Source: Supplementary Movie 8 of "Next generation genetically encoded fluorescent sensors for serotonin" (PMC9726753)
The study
The authors build fluorescent serotonin sensors from the human 5-HT1A receptor and circularly permuted GFP, and test them in HEK cells, rat hippocampal slice cultures, mouse brain slices and living mice.

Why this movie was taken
It belongs to the photostability tests. CA1 pyramidal neurons in organotypic hippocampal slices from Wistar rats were electroporated one by one with a green sensor and tdimer2, a red fluorescent protein that fills the cytosol, then scanned continuously with a two-photon laser for 1 min. This file shows the tdimer2 signal, in magenta, in a single panel; the green sensor is not shown. tdimer2 was excited at 1040 nm. It is a label, not a serotonin reporter, and no serotonin application is mentioned for this movie. The files do not say which part of the neuron is in view or which sensor variant it carries. 470 frames of 128 x 128 pixels at 7.8 Hz (128 ms per frame). No scale bar or clock in the frames.

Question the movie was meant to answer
How does the tdimer2 signal behave over 1 min of continuous two-photon excitation?

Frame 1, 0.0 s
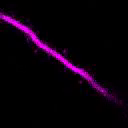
A single CA1 pyramidal neuron has filled one of its thin processes with tdimer2, a soluble tandem-dimer red protein that spreads through the cytosol, so the signal reports where cytoplasm lies and how much intact fluorophore it holds. The process is probably a dendrite: it runs unbranched, and a few faint spots sit just beside the shaft, where the heads of dendritic spines would lie. Spines hold far less cytosol than the shaft, so they should look this dim, but at this signal level I cannot rule out noise or a varicose axon. The serotonin sensor, a 5-HT1A receptor carrying circularly permuted GFP, is expressed in the same cell but is not shown, and tdimer2 does not respond to serotonin.

The minute of scanning tests a balance. Two-photon excitation can destroy chromophores within the focal volume, while fresh tdimer2 can diffuse in along the neurite from cytoplasm outside the scanned plane.

At the start, the process is continuous and strongly labelled, with no beading or swelling that would suggest injury. The signal fades toward one end, most likely because the neurite leaves the thin focal plane there. Bleaching is an unlikely cause, since scanning has only just begun.

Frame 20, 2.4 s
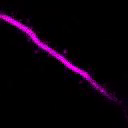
The neurite holds nearly all its tdimer2 through the first 2.4 s of scanning. The shaft stays continuous, and its total signal is about 2% lower than at the start, roughly twice the scan-to-scan flicker of 0.9%. Either a few chromophores have been destroyed or the focus has shifted slightly; diffusion along the shaft could also be replacing part of any loss. This signal alone cannot separate these. Only about 2% of the shaft's pixels are clipped at display maximum, so saturation hides little of a loss.

The faint spots beside the shaft keep recurring at the same places, on both sides, so they are real compartments rather than noise. Because they sit off the shaft's axis, where varicosities of an axon would not lie, they are probably the heads of dendritic spines, with necks too thin to show clearly. This strengthens the dendrite reading.

The dim end also keeps its gradient and continues as a very faint trace, as expected if the neurite leaves the focal plane there. The shaft shows no beading or swelling.

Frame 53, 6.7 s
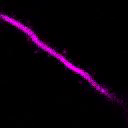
The neuron kept its total tdimer2 over these four seconds, but the two ends of the neurite changed in opposite directions. The segment leaving the focal plane gains about 14%, several times the flicker between scans, while the half leaving the field in focus loses about 5%. Bleaching cannot raise a signal, and cytosol does not pile up at one end without swelling it, so the dendrite or the focal plane has probably tilted slightly, bringing the far segment closer to focus. The near-constant total is therefore partly a balance of two focus effects.

The probable spine heads also persist on both sides of the shaft, fluctuating without a shared decline. In other dendrites, thin necks slow the exchange of cytosolic protein between spine and shaft, so a spine has a small, slowly refilled pool and might show bleaching before the shaft does. Their persistence argues against rapid chromophore destruction, but with so few photons from each spine, and exchange that can take only seconds, a modest loss could go unseen.

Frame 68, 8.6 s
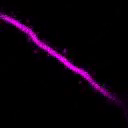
The neuron's total tdimer2 signal falls by only about 2% over these two seconds, and the neurite keeps its form without beading. The half leaving the field in focus goes on dimming, to about 10% below its start, while the segment at the focal-plane exit stays about 14% above its own start and the middle holds steady. The serotonin sensor on the same dendrite, shown in a companion recording, has the same pattern of a dimmer outgoing end and a brighter exit segment at this time. A shared pattern in two unrelated fluorophores points to a slow tilt of focus more than to tdimer2 destruction.

The probable spine heads remain in place on both sides. One below the shaft looks fainter than at 6.9 s, but its signal is too weak to call this bleaching. Another faint spot recurs beside the half leaving the field in focus and may be a further spine.

In other CA1 neurons, small soluble molecules and proteins commonly exchange between spine and shaft within a fraction of a second to several seconds, so refilling could keep pace with slow bleaching in many spines. The spines' persistence argues against rapid chromophore destruction, but it cannot separate little loss from modest loss being replaced.

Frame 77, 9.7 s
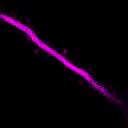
The neuron begins a shared dimming over this second, with its shape unchanged. The segment leaving the focal plane drops by about 5%, reversing part of its earlier gain, so a focus change is at least part of the cause. The focused middle, which had held its starting signal, also falls by about 3%, while the half leaving the field in focus stays level. Because the middle lies closer to focus, early chromophore loss may contribute, but one second is too short to separate the two.

The probable spine below the shaft, which looked fainter at 8.6 s, remains detectable in the following scans and is somewhat clearer at 9.5 s before dimming again. That up-and-down course fits the few photons a small volume of cytosol yields, rather than progressive bleaching. The spine above the shaft keeps its place and flickers. Ten seconds in, neither spines nor shaft show the swelling or beading that would suggest light damage, at least at this resolution.

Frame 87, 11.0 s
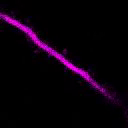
The neuron's tdimer2 signal keeps falling over this interval, to about 7% below the start, and the neurite keeps its smooth, unbeaded form. The focused middle loses a further 2 to 3% and the segment leaving the focal plane about 8%, while the half leaving the field in focus is unchanged. That unevenness says focus is still moving, so not all of the drop is chromophore loss.

The probable spine below the shaft, near the focal-plane exit, is almost lost at 11.0 s, and the spine above the shaft is also dimmer than in the first ten seconds. Both lie near the stretch of shaft that dims, so a focus change could affect spine and shaft together.

Two-photon excitation falls off steeply away from focus, so tdimer2 in the segment leaving the focal plane is probably excited, and bleached, less than in the focused shaft. Its large swings are therefore a better guide to focus than to chromophore loss; the focused shaft is the better witness for bleaching.

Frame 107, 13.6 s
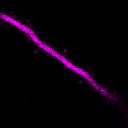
The neuron's tdimer2 signal is now about 10% below the start, well beyond the scan-to-scan flicker, while the neurite stays smooth and unbeaded. Over these 2.6 s the focused middle loses another 5% and the segment leaving the focal plane 8%, which ends at its lowest since scanning began. All parts of the focused shaft are now dimmer by 10 to 12%. The sensor on the same dendrite, in the companion recording, has lost far less at this moment, so shared focus movement is not enough and some tdimer2 chromophores have probably been destroyed.

The probable spine below the shaft, near the focal-plane exit, was barely visible at 11.0 s but becomes clear again by 12.3 s and is still detectable at 13.6 s. Its deepest dimming was therefore not lasting. Under constant scanning, bleaching and resupply should settle toward a steady level, not rise and fall, so photon noise from a tiny volume of cytosol, with a small focus shift, explains the rebound best. Averaged over neighbouring scans, though, all three probable spines are 10 to 20% dimmer than at the start, in step with the shaft.

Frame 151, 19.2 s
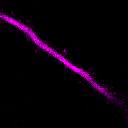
The neuron shows no further loss in total, staying about 10% below its starting tdimer2 signal after about 150 scans, but its parts diverge. The segment leaving the focal plane recovers by about 12%, repeating its rise of the first eight seconds, while the half leaving the field in focus falls by another 3% and the middle holds. A recovery cannot come from destroyed chromophores, so the focus is swinging back and forth, and its upswing may be offsetting continued slow bleaching.

The shaft's profile offers another test. If chromophores were destroyed faster than diffusion replaced them, the middle of the scanned stretch, farthest from unscanned cytoplasm, should dim most. No clear dip appears: the middle remains among the brightest parts. Slow bleaching with rapid exchange would leave none.

The probable spine above the shaft flashes clear in the scan at 19.2 s but is dimmer in the scans around it than earlier. The one below reappears at 18.3 s and is almost lost at 19.2 s. A third faint compartment, beside the other half of the shaft, drops near 15 s and stays about a quarter to a third below its starting signal. The shaft stays unbeaded.

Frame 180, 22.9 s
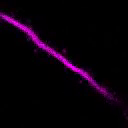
The neuron has now lost about 12% of its starting tdimer2 signal, after about 180 scans. Since 19.2 s the half leading out of the field in focus has dimmed by about 4%, while the middle held its level and stays brightest. The segment leaving the focal plane rose to a second peak near 21.5 s, about 13 s after its first, and is now falling. That rhythm marks a slow, repeated focus swing, perhaps from the slice or perfusion, on top of a downward trend. At the earlier peak this segment stood about 14% above the start; at this one only 5%, so comparing like with like still leaves a loss.

The weak spine below the shaft, almost lost at 19.2 s, is clear at 21.6 s, faint at 22.3 s and visible again at 22.9 s. That weakens slow refilling through a thin neck as the reason for its brief fading. The spine above persists, and the faint spot beside the other half of the shaft keeps recurring, so it is probably a third spine. The shaft shows no beading.

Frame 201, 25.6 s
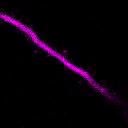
The neuron's tdimer2 signal falls to about 15% below the start after about 200 scans, but part of this step is focus. The half of the shaft that leaves the field in focus brightens by about 5%, while the segment leaving the focal plane loses about 11% and the middle about 5%. Opposite changes along one continuous cytosol are best explained by the focal plane tilting back again, so the recovery of one half does not cancel the loss: that half is still about 12% below its start.

The spine above the shaft persists, and the probable third spine is traceable and clear at 25.6 s. The weak spine below keeps flickering near the detection limit. Averaged over several scans, all three are about a quarter dimmer than at the start, so the small compartments share the decline without disappearing. The shaft is unbeaded, so light damage to the dendrite's shape is not visible.

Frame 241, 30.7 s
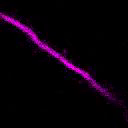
Halfway through the scan, after about 240 passes, the neuron's total tdimer2 signal is steady over these five seconds, at about 14% below the start. The segment leaving the focal plane regains about 10% as the slow focus swing returns, while the half leaving the field in focus loses about 6%, so the steady total again hides opposite changes. The shaft stays continuous and unbeaded, and its middle is still among the brightest parts. It looks slightly thinner and grainier at 30.7 s, but not in the neighbouring scans; this single-frame difference coincides with a refresh of the video compression and is no evidence that the dendrite shrank.

In other neurites, soluble proteins spread over several micrometres within seconds, so bleaching and resupply could be approaching a balance if this stretch is that short. A decline that continues on average means the two are not yet equal.

The spine above the shaft persists. The probable third spine is traceable through 29.8 s but nearly lost in the scan at 30.7 s, while the weak spine below is clear around 26.5 s and then faint. Averaged over scans, they hold about two thirds to three quarters of their starting signal.

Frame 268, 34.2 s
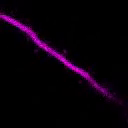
The neuron's tdimer2 signal is about 17% below the start by 34.2 s, about 270 scans in, and the shaft has dimmed by some 5% in the middle over these 3.5 s. The segment leaving the focal plane peaked near 32 s, now just below its starting level, and has begun to fall, so part of this step is the recurring focus swing. Successive peaks of that segment have become lower, from 14% above the start to about 2% below it. That downward drift between matched phases is what gradual chromophore loss adds. No mid-shaft dip stands out, as expected if diffusion along the neurite spreads the loss.

The spines argue against a large loss. The probable third spine, nearly gone in the scan at 30.7 s, is back by 31.2 s and remains traceable through 34.2 s. The weak spine below the shaft is faint around 32.5 to 33.0 s, then clearer, and the spine above stays visible. All keep most of their cytosolic label, at about 65 to 75% of their starting signal.

The shaft no longer looks thin and grainy, which supports treating its appearance at 30.7 s as a single-frame effect. It shows no beading.

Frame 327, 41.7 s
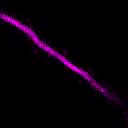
The neuron continues to lose tdimer2 signal, reaching about 20% below the start at 41.7 s, about 325 scans in. The dimming of the shaft seen at 34.2 s does not reverse: the middle falls from about 82 to 79% of its start and the neighbouring stretch by a similar amount, while only the end leaving the field in focus stays level. The segment leaving the focal plane reaches a low near 38.7 s and then starts to recover, in time with the earlier focus swings. The slow swing therefore shapes the course within the interval, but each low has been deeper than the last, which focus swings of steady size would not produce. Chromophore loss faster than resupply is the simplest cause.

The spine above the shaft persists throughout, and the probable third spine weakens around 39.1 s but is visible again by 40.4 s. The weak spine below is faint from about 37.9 s onward, near the detection limit. Averaged over scans, all three now hold about two thirds of their starting signal, so the spines are declining along with the shaft. The shaft remains smooth and unbeaded.

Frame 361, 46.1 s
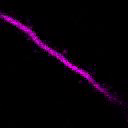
The neuron's tdimer2 signal rises slightly over these seconds, from about 20 to 19% below the start after about 360 scans. The gain is in the segment leaving the focal plane, up about 10%, and in the middle, up about 4%, while the half leaving the field in focus falls by about 4%. This is the same pattern as the earlier focus swings, so it does not show tdimer2 being replaced. At this phase the exit segment stands about 7% below the start, whereas it was 14% above at the first such peak.

The weak spine below the shaft is visible again around 42.5 s and from 44.6 to 46.1 s, so its near-disappearance after 37.9 s was not permanent. The spine above also persists; at 44.6 s its signal stretches toward the shaft, perhaps hinting at a neck, but one scan is too little to show a shape change.

The probable third spine stays traceable through 45.3 s, then almost vanishes at 46.1 s as the shaft turns thin and grainy. The same pairing occurred at 30.7 s, exactly 120 scans earlier, and the video compression refreshes every 30 scans, so compression explains both better than a change in the dendrite.

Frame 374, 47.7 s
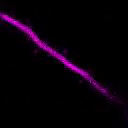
The neuron remains about 20% below its starting tdimer2 signal, about 370 scans in, and the dendrite keeps its form. The small drop over these 1.6 s comes mainly from the segment leaving the focal plane, which loses about 10%; the middle falls by 2 to 3% and the half leaving the field in focus rises by a similar amount. Bleaching should act most strongly in focus and cannot brighten one end, so this step is the recurring focus swing rather than new chromophore loss.

The probable third spine, almost gone at 46.1 s, is faintly back by 46.3 s and clear at 47.2 to 47.5 s, while the shaft regains its smooth outline. Return within a few scans supports video compression as the cause: the spine had not lost its cytosol or its chromophores.

The spine above the shaft persists but looks fainter at 47.7 s, and the weak one below stays traceable, fainter around 46.6 s. Both brief changes are within their usual flicker. The shaft shows no beading that would suggest light damage.

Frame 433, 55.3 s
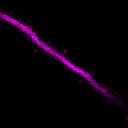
The neuron shows almost no further loss of tdimer2 over these seven and a half seconds: after about 430 scans its signal is about 21% below the start, less than 1% lower than at 47.7 s. The segment leaving the focal plane drops to a low near 51 s and then recovers, matching the low of one swing earlier almost exactly, and the middle ends where it began. Only the half leaving the field in focus is slightly dimmer. The decline has therefore slowed, which would fit bleaching approaching a balance with diffusional resupply or the exhaustion of a fast-bleaching fraction. The dendrite keeps its smooth, unbeaded form.

All three probable spines are detectable at 55.3 s. The one above is faint at 51.4 s and clearer by 52.7 s. Its link to the shaft is too weak to judge in any one scan, but across many scans a band of cytosol joins head and shaft, several times brighter than the glow at the same distance from the shaft elsewhere, so it probably has a neck.

Averaged over scans, the spines hold about 60 to 65% of their starting signal, against nearly 80% for the shaft. These small compartments have lost more than the shaft but have not emptied.

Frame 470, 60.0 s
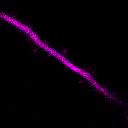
The neuron ends the minute of scanning, about 470 passes, with about 79% of its starting tdimer2 signal and a smooth, unbeaded dendrite. The total is unchanged since 55.3 s. The segment leaving the focal plane rose to another peak near 57.7 s, the same height as the previous one, and is falling again at the end. Equal peaks one swing apart confirm that the net loss has nearly stopped. The middle of the shaft is still among its brightest parts.

All three probable spines remain traceable at the end. The weak one below nearly disappears around 56.0 to 56.8 s, is clear at 57.6 s and is fainter at 60.0 s, in step with the focus of the neighbouring shaft segment, so part of its variation is probably focus. The spine above is joined to the shaft by a faint band of cytosol, as a spine with a neck would be.

The tdimer2 pool has therefore bleached mildly and is now close to steady, through slower destruction, diffusional resupply, or both. Most chromophores in the shaft survive, and the dendrite's form gives no sign of light damage.

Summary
A CA1 pyramidal neuron fills a thin neurite, almost certainly a spiny dendrite, with soluble tdimer2, whose signal reports cytoplasm and intact fluorophore. Two-photon scanning can destroy chromophores in the focal volume, while diffusion along the shaft can bring in intact protein. Over 60 s and 470 scans the shaft stayed continuous and unbeaded, and three faint compartments beside it, probably spine heads, remained traceable to the end.

The dendrite's displayed tdimer2 signal fell by about 21%. The total changed by only about 2% in the first 9 s, was 10% down by 13.6 s, 14% by 30.7 s and 20% by 41.7 s, then changed little. Superimposed on this is a swing of about 12.5 s, strongest in the segment leaving the focal plane and often opposite at the other end, as expected from a slow focus tilt. The swing explains the temporary recoveries; the trend between matching phases explains the loss.

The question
Answered for this dendrite: tdimer2 bleaches mildly, losing about a fifth of its signal in 1 min, with the loss slowing toward the end. The authors also describe the bleaching as mild. Focus alone does not explain it. The sDarken sensor on this same dendrite, in the companion Movie 9, shows nearly the same focus swing in step at the focal-plane exit, yet ends within about 2 to 3% of its starting signal. That sensor control also shows that this dendrite was not simply leaving the focal plane. The percentage comes from the compressed, display-scaled video; about 2% of shaft pixels were clipped at the start, so the true loss may be slightly larger. The movie cannot separate chromophore destruction from resupply.

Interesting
1. The dendrite bears spines. Three compartments recur off the shaft's axis on both sides; averaging shows one joined to the shaft by a neck-like band, and the membrane sensor in Movie 9 outlines protrusions along the same dendrite. Confidence is high for the best-resolved spine, moderate for the other two. An averaged z-stack would settle them.

2. The spines lose more than the shaft: about 27 to 34% between the first and last focus swings, against about 20%. Equally dim parts of the shaft's edge and tail lose only about 17 to 20%, so display clipping is not the reason. A spine head may be resupplied more slowly through its neck. In other CA1 spines filled with a small dye, recovery after bleaching slows with neck length (PMC4019874). Confidence is low to moderate, because three dim spines also move in focus. Bleaching one spine and timing its recovery would test it.

3. The loss is nearly uniform along the shaft, and it slows. Fast diffusion could share the loss while resupply approaches balance, or a fast-bleaching fraction may be exhausted. Confidence in the slowing is moderate; its cause is unknown. Pausing the scan would help: recovery in the dark favours resupply, though reversible dark states must be excluded. Varying laser power would also help, since two-photon bleaching of red proteins such as tdTomato rises with at least the square of power (PMC8775990).

4. tdimer2 fades while the sensor does not. A sensor-to-tdimer2 ratio would therefore drift upward by about a quarter over a minute like this without any serotonin change. Confidence is fairly high for this cell; other cells and powers would show how general it is.

